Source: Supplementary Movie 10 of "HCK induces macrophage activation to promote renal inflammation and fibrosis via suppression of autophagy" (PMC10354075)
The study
The authors ask what HCK, a SRC family kinase, does in macrophages, using knockout mice, inhibitors, cultured macrophages and mouse models of kidney injury.

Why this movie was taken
It is one of four movies (9-12) of mouse bone marrow-derived macrophages pretreated with the HCK inhibitor dasatinib; movies 1-4 show wild-type cells and 5-8 HCK-knockout cells. The cells are embedded in Matrigel, in medium with L929 supernatant at 37 °C. Z stacks (30 µm steps) were projected, converted to 8-bit and thresholded, so cells appear as dark outlines on white; no fluorescent marker is described. Images were taken every 3 min for 10 h; the first 15 were removed for analysis, which fits the 185 frames here. Each circle marks one cell detected by TrackMate (estimated object diameter set to 40 µm); coloured lines appear to be the tracks, some already drawn in the first frame. Single field, no printed clock or scale bar.

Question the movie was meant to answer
How do dasatinib-treated macrophages move in a 3D matrix, and how fast, compared with the other groups?

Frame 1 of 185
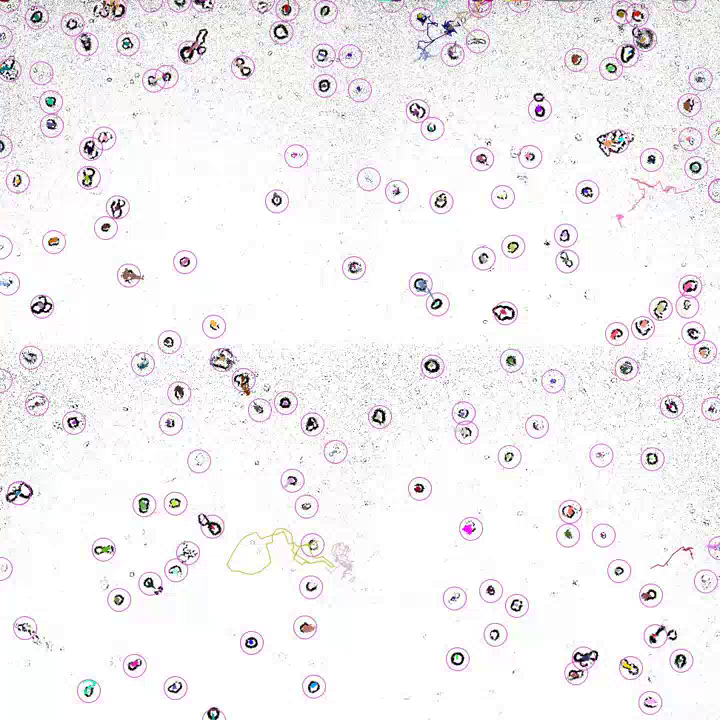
These are primary mouse macrophages suspended in Matrigel, a laminin- and collagen IV-rich gel, and fed by L929 supernatant, which supplies M-CSF for survival and motility. To travel through such a gel, a macrophage must either squeeze through its pores by actomyosin-driven shape change or extend long protrusions, grip the matrix and open a path with proteases. In other work, HCK supports the second, mesenchymal mode by helping organise podosomes, the actin-rich adhesions where matrix is degraded. Dasatinib should weaken that machinery, but it also blocks other SRC-family kinases, ABL and the M-CSF receptor, so any defect cannot be assigned to HCK from this movie alone.

At the start, most cells are rounded, compact and separate, with few obvious long protrusions. A few are elongated, and others touch in pairs or small clusters. Faint, broken outlines are probably cells between the widely spaced focal planes rather than dying ones.

If the tracks already drawn cover the whole recording, most macrophages will only jiggle in place, since their paths stay within about a cell's width, while a handful wander much farther. One winding, looping path suggests exploration without a sustained direction. Actual movement, and its speed, remains to be seen in later frames.

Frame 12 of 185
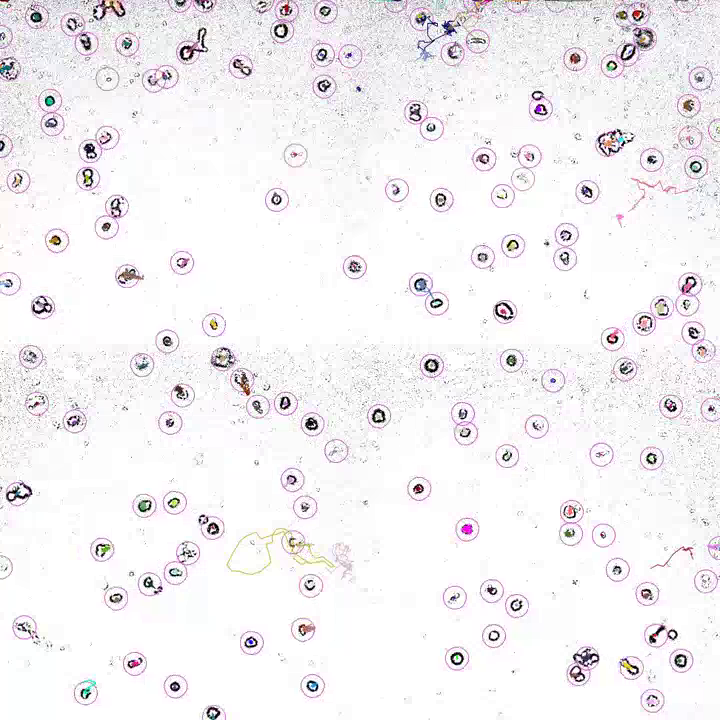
Over about half an hour, most macrophages change shape without going anywhere: their outlines bulge, lengthen or round up while their centres shift by only a fraction of a cell width. Some briefly become two-lobed or elongated, including cells in the loose group near the right edge. Dasatinib has therefore not frozen the cytoskeleton. Actin and myosin probably still deform the cortex, but little of that force becomes traction or squeezes the cell through the gel. This confinement cannot be put down to the drug alone, because in untreated movies from the same set most cells also stay in place for hours. Tight Matrigel pores are therefore a simpler explanation than weakened adhesion signalling, though both may act.

The cell on the long looping path is an exception. It stays almost still for about 20 min, then moves roughly 25 µm along its drawn route, taking circles as 40 µm. This supports the idea that tracks include future positions, and shows that the matrix is passable for at least some treated cells.

Faint cells gain or lose their circles as detection flickers, which is not evidence of death or arrival.

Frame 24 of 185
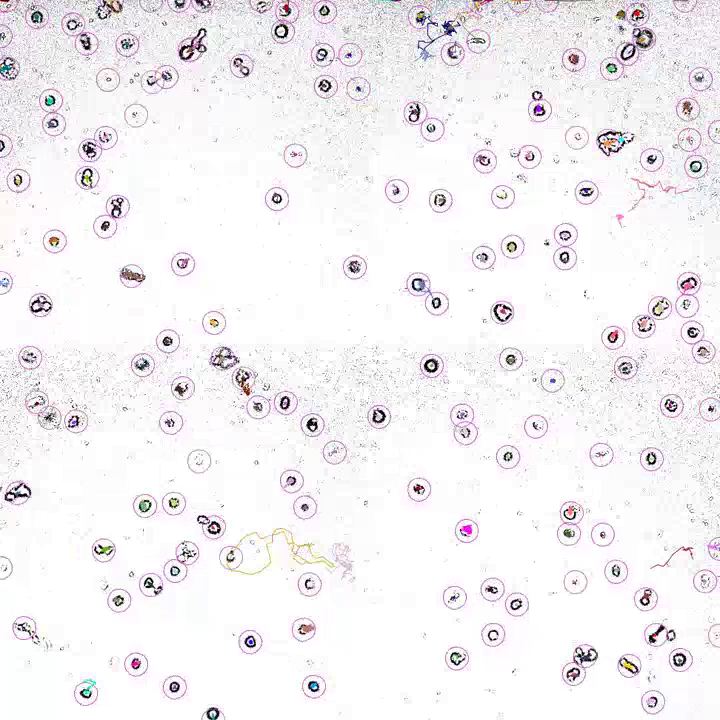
One macrophage now migrates steadily while nearly all its neighbours stay put. In about 36 min the small, faint cell on the looping path covers roughly three circle diameters, slowly at first and then mostly faster. If the circles are drawn at 40 µm, that is about 3 µm/min. It keeps one general direction before turning into the loop, so my earlier "without a sustained direction" holds only over longer times. It shows no long protrusion or obvious pauses to open a path, which hints at amoeboid squeezing rather than podosome-based digging. It could also be following a soft track or gel interface, or be a different, faster leukocyte; outlines alone cannot decide.

The other cells keep remodelling in place. The long-tailed cell near the upper left broadens along its process, and one in the lower-right cluster spreads into lobes, with little shift of either body. Contractility and protrusion therefore persist under dasatinib, but are rarely converted into travel.

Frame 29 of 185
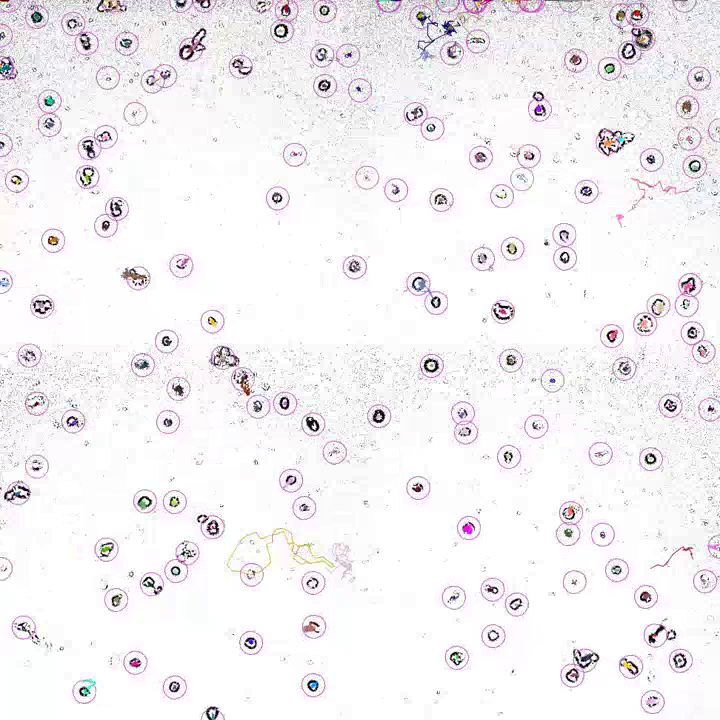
The fast, small cell on the looping path is now turning rather than advancing straight. Over 15 min it swings from the loop's far side onto its lower limb, covering about 60 µm if circles are 40 µm, at roughly 4-5 µm/min and finally 3 µm/min. It briefly stretches but extends no lasting long protrusion. It has probably shifted its leading edge to a new side, as amoeboid cells often do, though a local obstacle could also deflect it.

A second faint cell becomes visible between two residents near the left margin, where nothing was detected 3 min earlier, so it probably came up from another depth. It moves about two circle diameters in 12 min, near 7 µm/min, then nearly stops, while the residents stay put. If this is one cell, rapid movers are not unique. Because no line clearly marks its route, the drawn tracks may miss some of them, and my early count of wanderers may be low.

Most other macrophages still only reshape in place; one lower-right cell goes from lobed to broadly triangular.

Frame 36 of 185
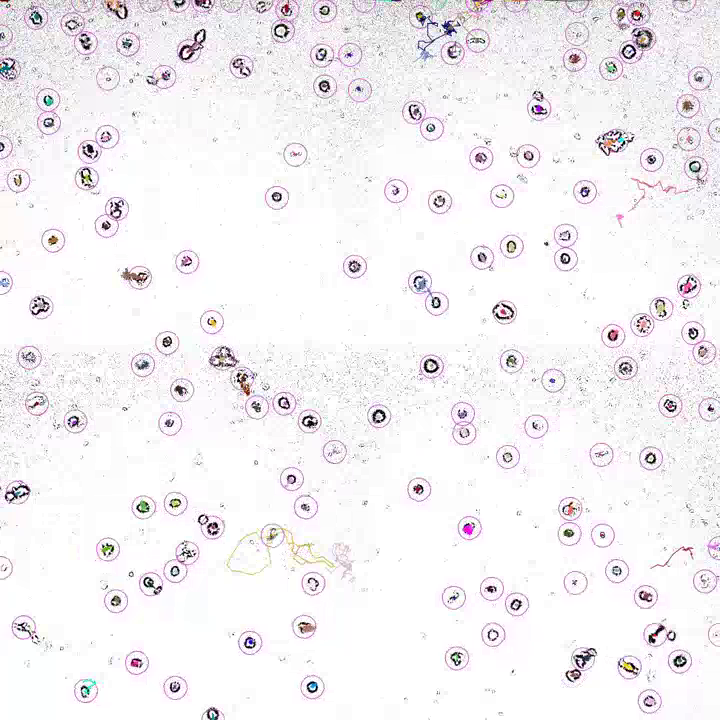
The fast macrophage completes its turn and crawls back toward where its drawn route enters the loop, so it migrates actively but explores this region rather than leaving it. Taking the circles as 40 µm, it covers roughly 90-95 µm in 21 min, about 4.5 µm/min, with one step near 7 µm/min between slower ones. It stays small, lengthening only briefly, which still favours amoeboid movement, probably cycles of leading-edge extension and rear contraction.

The second faint mover restarts and heads for the nearby left margin. It covers almost a circle diameter in 3 min, passes beside a lobed resident, continues more slowly to the edge, and is then no longer visible, so it probably leaves the field. Since the neighbours do not shift with it, passive drift is unlikely. More than 10 µm/min is high for a macrophage in gel, however, so it may be another leukocyte, all of which use the faster amoeboid mode in other work (PMC4594015), or the objects may have been mislinked.

Near the right margin, a faint cell is newly detected beside the start of a long drawn path, without yet travelling far. Nearly all other cells keep reshaping within about half a cell width.

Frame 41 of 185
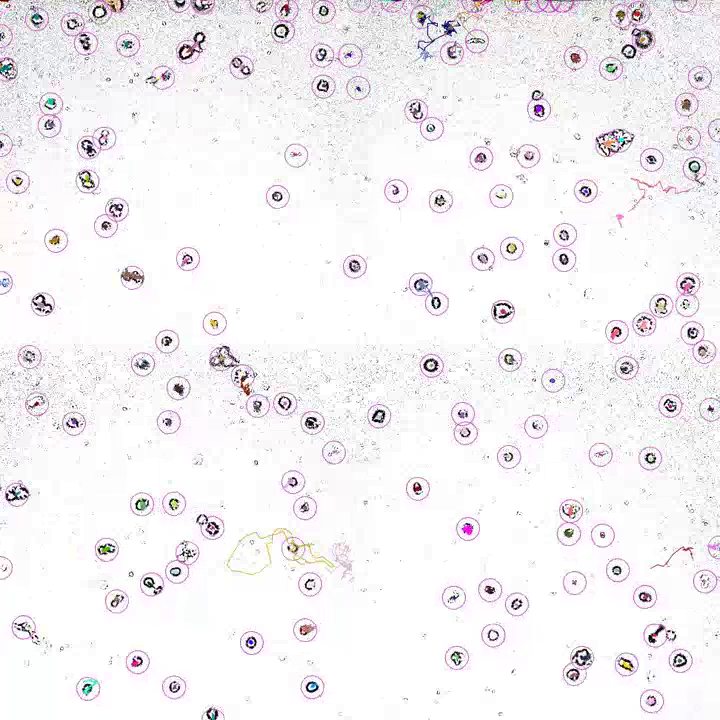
The fast macrophage has rounded the top of its loop and is now heading back alongside the route it arrived on, so it is re-exploring gel it has already crossed. Taking the circles as 40 µm, it crawls at about 2.5-3 µm/min for 9 min, then speeds up to roughly 8 µm/min in the last step, about 60 µm of path in 15 min. It keeps a small body with no obvious long protrusion. Slow turning followed by a rapid run fits a cell re-establishing its front and rear before contracting forward. Its return close to its earlier route modestly favours a pre-existing soft path, or a channel it left behind, though chance would also explain one overlap.

The resident cells still spend their cytoskeletal activity on shape. A lobed cell near the left margin passes through three-lobed and elongated forms within minutes, yet its centre shifts by less than a quarter of a circle diameter. Under dasatinib, then, rapid cortical remodelling persists without net travel in most cells.

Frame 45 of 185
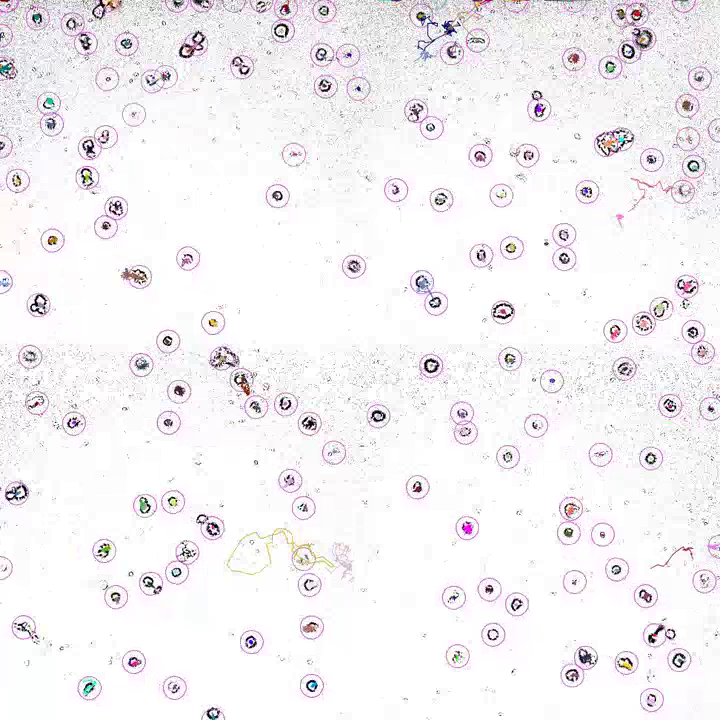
The fast macrophage pauses, then resumes, so its travel comes in bursts. It stays almost still for about 3 min beside its earlier route, edges forward, advances about 15 µm in 3 min if the circles are 40 µm, and slows again. It ends about 25 µm away after 12 min, or 2 µm/min, well below its previous run. It was probably repolarising or squeezing through a tighter spot, since it shows no lasting protrusion that would suggest slow matrix digging.

An elongated cell in the left half shortens toward one end, and its centre creeps about a third of a circle diameter. Its rear can evidently retract, so actomyosin contraction persists under dasatinib. Its short, tangled track suggests such shifts mostly cancel out, perhaps because new forward grip is weak.

The faint cell near the upper right margin leaves the side of a bold, round resident. It is detected in four successive frames as it moves about 20 µm inward along the long drawn path, near 2 µm/min, so it is a second wanderer. Most others still only reshape in place.

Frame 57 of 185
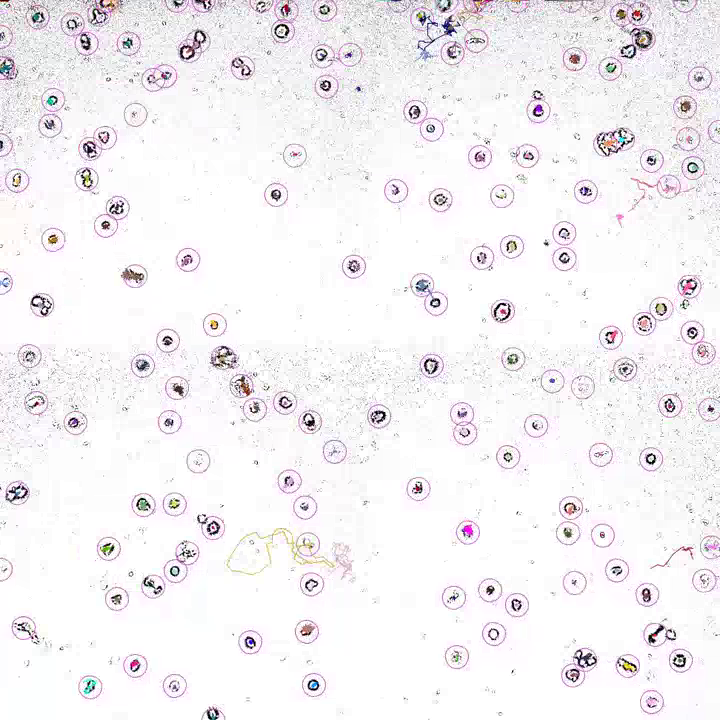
The fast macrophage reverses, so its motor stays active while its direction does not. It crawls away from the loop for about 12 min at roughly 4-5 µm/min if circles are 40 µm, almost stalls at the far end of its drawn route, then turns back along nearly the same stretch at about 3-4 µm/min. It covers some 115-125 µm in 36 min but finishes only about 25 µm from where it began. A stall between opposite runs fits the cell dismantling one front and building another, perhaps inside a channel that guides it both ways; an obstacle at the far end is equally possible.

The faint cell near the upper right margin advances only about 25 µm more along its long path, roughly 0.7 µm/min. At the upper edge of the field, another mover comes into view. Probably one bolder cell, it passes about 55-60 µm between stationary residents in some 30 min, near 2 µm/min. Motility under dasatinib is therefore not limited to two cells.

Among resident cells, one near the left margin alternates between two-lobed and elongated forms without leaving its place. Its deformations cancel out rather than adding up to travel.

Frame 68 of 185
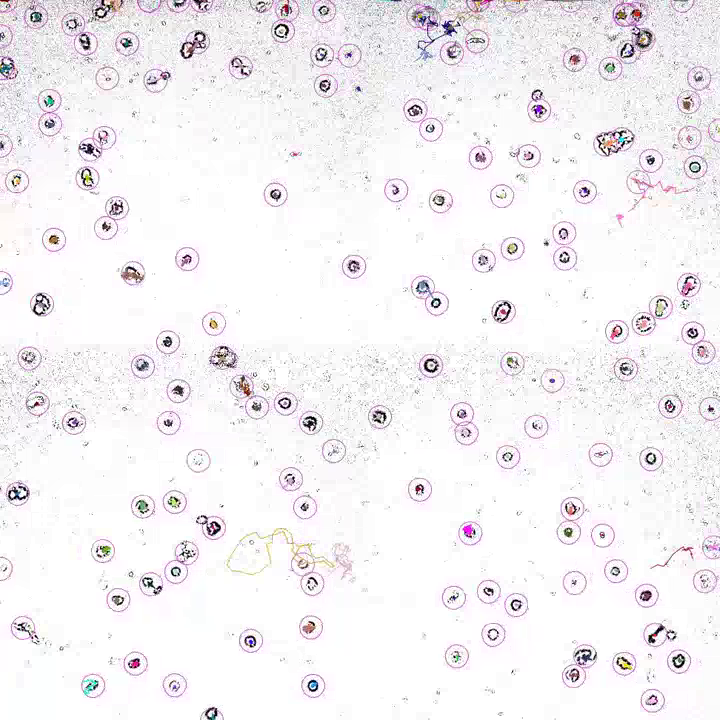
The fast macrophage has dropped into a slow, creeping phase while another mover speeds up, so motility under dasatinib is intermittent rather than fixed for each cell. Taking circles as 40 µm, the cell beside the loop covers only about 45-60 µm in 33 min, under 2 µm/min, with near-stalls between small steps. It now slips off sideways from the stretch it had been retracing, so that stretch is not a channel it is bound to. It may be searching for a new opening, with its front weakly polarised.

The faint cell near the upper right margin has advanced about 50 µm along its drawn path, roughly 1.6 µm/min, about twice its earlier rate. The mover at the upper edge meets a resident. Their outlines overlap for several minutes, then it emerges on the other side and circles close by, while the resident keeps its place. It evidently crawls past rather than pushing its neighbour aside.

Residents keep deforming: one right of the central cluster goes from ringlike to elongated and ragged, then back to ringlike, almost in place. Its cortex evidently contracts and relaxes reversibly, probably without enough grip for net movement.

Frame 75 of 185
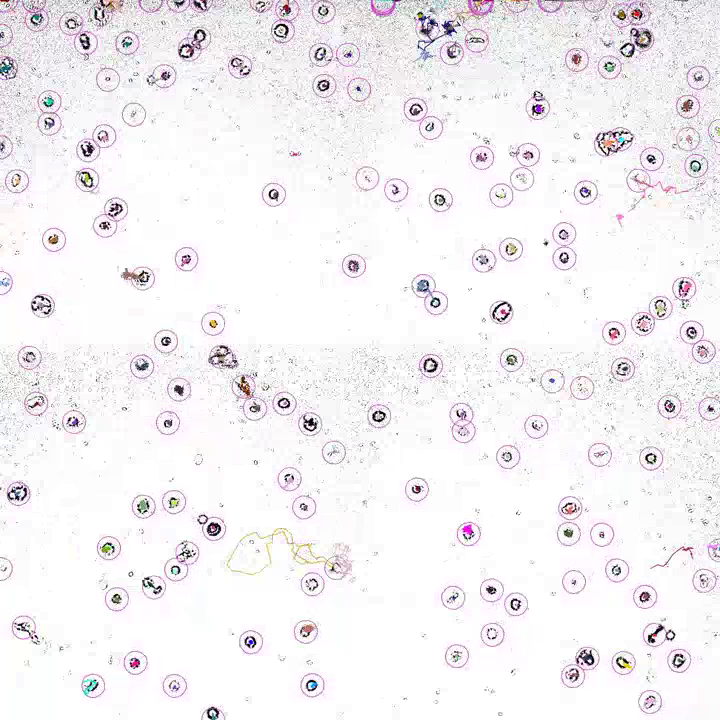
The fast macrophage leaves its slow phase and runs again, so its earlier creeping was a pause rather than a lasting loss of motility. Taking circles as 40 µm, it edges about 10 µm in the first 6-9 min and passes against a resident cell. There the two are detected as one, so its identity afterwards is probable rather than certain. It then travels faster, finishing about 60 µm away, near 3 µm/min on average and 4-5 µm/min at best. This returns it to the far end of its drawn route. Although it slipped sideways earlier, nearby gel may still favour this path, or the cell may simply be exploring locally.

The elongated cell in the left half draws in one end and rounds up, shifting its centre by nearly 20 µm. Its rear evidently detaches and contracts under dasatinib, turning this shape change into a short step.

The upper-right wanderer stays almost still, and most other cells barely shift.

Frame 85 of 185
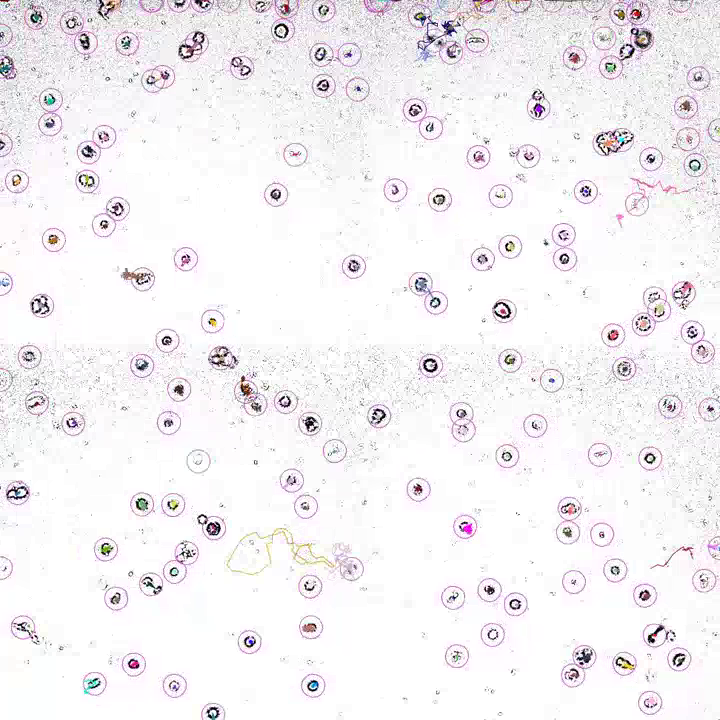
Motility passes from the loop cell to other wanderers. Taking circles as 40 µm, the macrophage by the loop slows after its run, edging only about 25-30 µm beyond the end of its looping route in 30 min, under 1 µm/min. It now lies in a separate short, tangled track, perhaps its own path after a break in linking. If so, it is making small, cancelling moves, probably because its front is weakly polarised.

The upper-right wanderer, almost still before, turns off its earlier course and covers about 40-45 µm, near 1.5 µm/min. It steps, nearly halts for several minutes, then steps again along the route toward the next drawn segment. Such bursts fit repeated extension and contraction, or waiting until the gel gives way. The mover at the upper edge works about 30 µm away from the resident it had passed, changing shape strongly as it goes, so at least two cells are exploring at once.

Most residents stay put. In the right-hand group, a faint outline separates from the upper side of one cell and is still separate at the end. It may be a lobe, or a small neighbour that had overlapped it; division is possible but unproven.

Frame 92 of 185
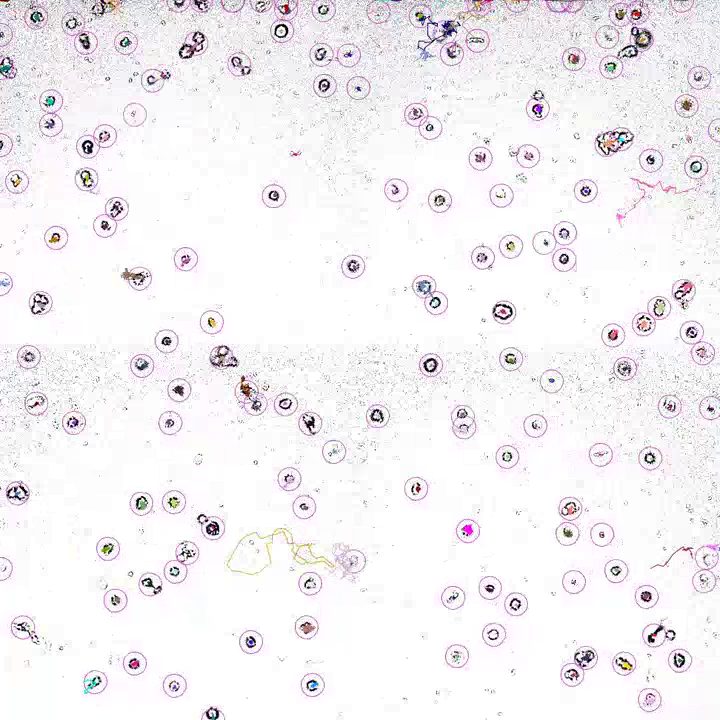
The upper-right wanderer makes another burst rather than crawling continuously. It barely moves for about 6 min, then covers roughly 25-30 µm in the next 9 min, taking circles as 40 µm, or about 3 µm/min. This carries it to the last drawn segment of its route. Its detection then lapses, which probably reflects its faint outline rather than death. The burst fits a cell waiting to polarise or find passable gel before contracting forward.

The mover at the upper edge bursts at nearly the same time, stretching out and shifting some 35 µm in 15 min, over 2 µm/min, then slowing.

The macrophage beyond the loop now moves only about 15 µm in 21 min, staying within its tangled track, as expected if its small steps cancel out. Another cell near the lower right margin lies about 20 µm farther into the field, a possible slow mover.

In the right-hand group, the faint outline rejoins its neighbour within 3 min and the two stay merged, which argues against division. Either a lobe was drawn back in or a small cell returned to overlap it. Most others only reshape in place.

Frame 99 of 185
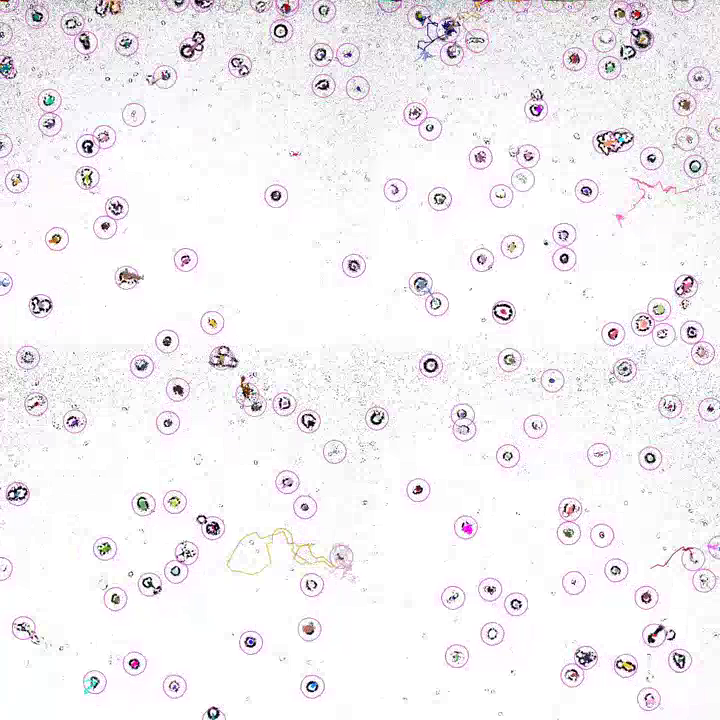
Small steps are mostly being spent inside small territories. The elongated macrophage in the left half holds still for about 9 min, then shifts roughly 20 µm in 12 min, taking circles as 40 µm, to the opposite end of its short track. This supports repeated to-and-fro moves that cancel out, probably because its contractility works but neither end stays dominant.

The macrophage beyond the loop likewise drifts only about 20-25 µm back toward the loop, near 1 µm/min. The mover at the upper edge has stopped travelling and reshapes within about a cell width.

The cell near the lower right margin advances a further 20 µm or so, reaching the start of a drawn path, so it is now a more convincing slow wanderer.

Among residents, one right of the central cluster again goes from elongated to ringlike almost in place.

In the right-hand group, a small, faint outline leaves the lower side of the resident, opposite the side where one had separated before. A small motile cell that slid past the resident now seems likelier than a retracted lobe or division, although its path across the resident is hidden.

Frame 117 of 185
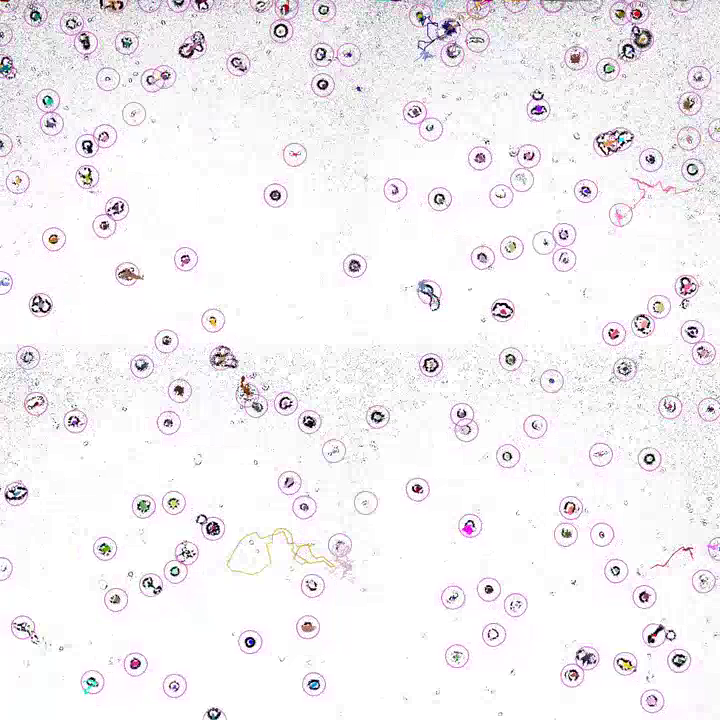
The lower-right wanderer makes the main run of these 54 min, so travel is still possible more than five hours in. Taking circles as 40 µm, it creeps and nearly stalls for about 35 min, then covers some 60 µm in 15 min, about 4 µm/min, to the end of its drawn route, roughly 75 µm away overall. It is faint throughout and then loses its circle, perhaps slipping out of focus. The other wanderers are nearly stationary. The upper-right one reappears at the end of its route and hardly moves, probably having lost its front or met tighter gel, and the one beyond the loop ends only about 15-20 µm away.

In the right-hand group, the small, faint outline moves across to the lower neighbour and merges with it within 12 min, while the resident it left remains small and round. This favours a small motile cell passing between contacts.

Two neighbours right of the field's centre remain separate until the last few minutes. Then the upper cell extends to the lower one, which has scarcely moved, and both appear as one long, curved outline. Contact or bridging explains this; fusion is not shown. A drawn track already joins them, so some apparent travel may be a switch of identity.

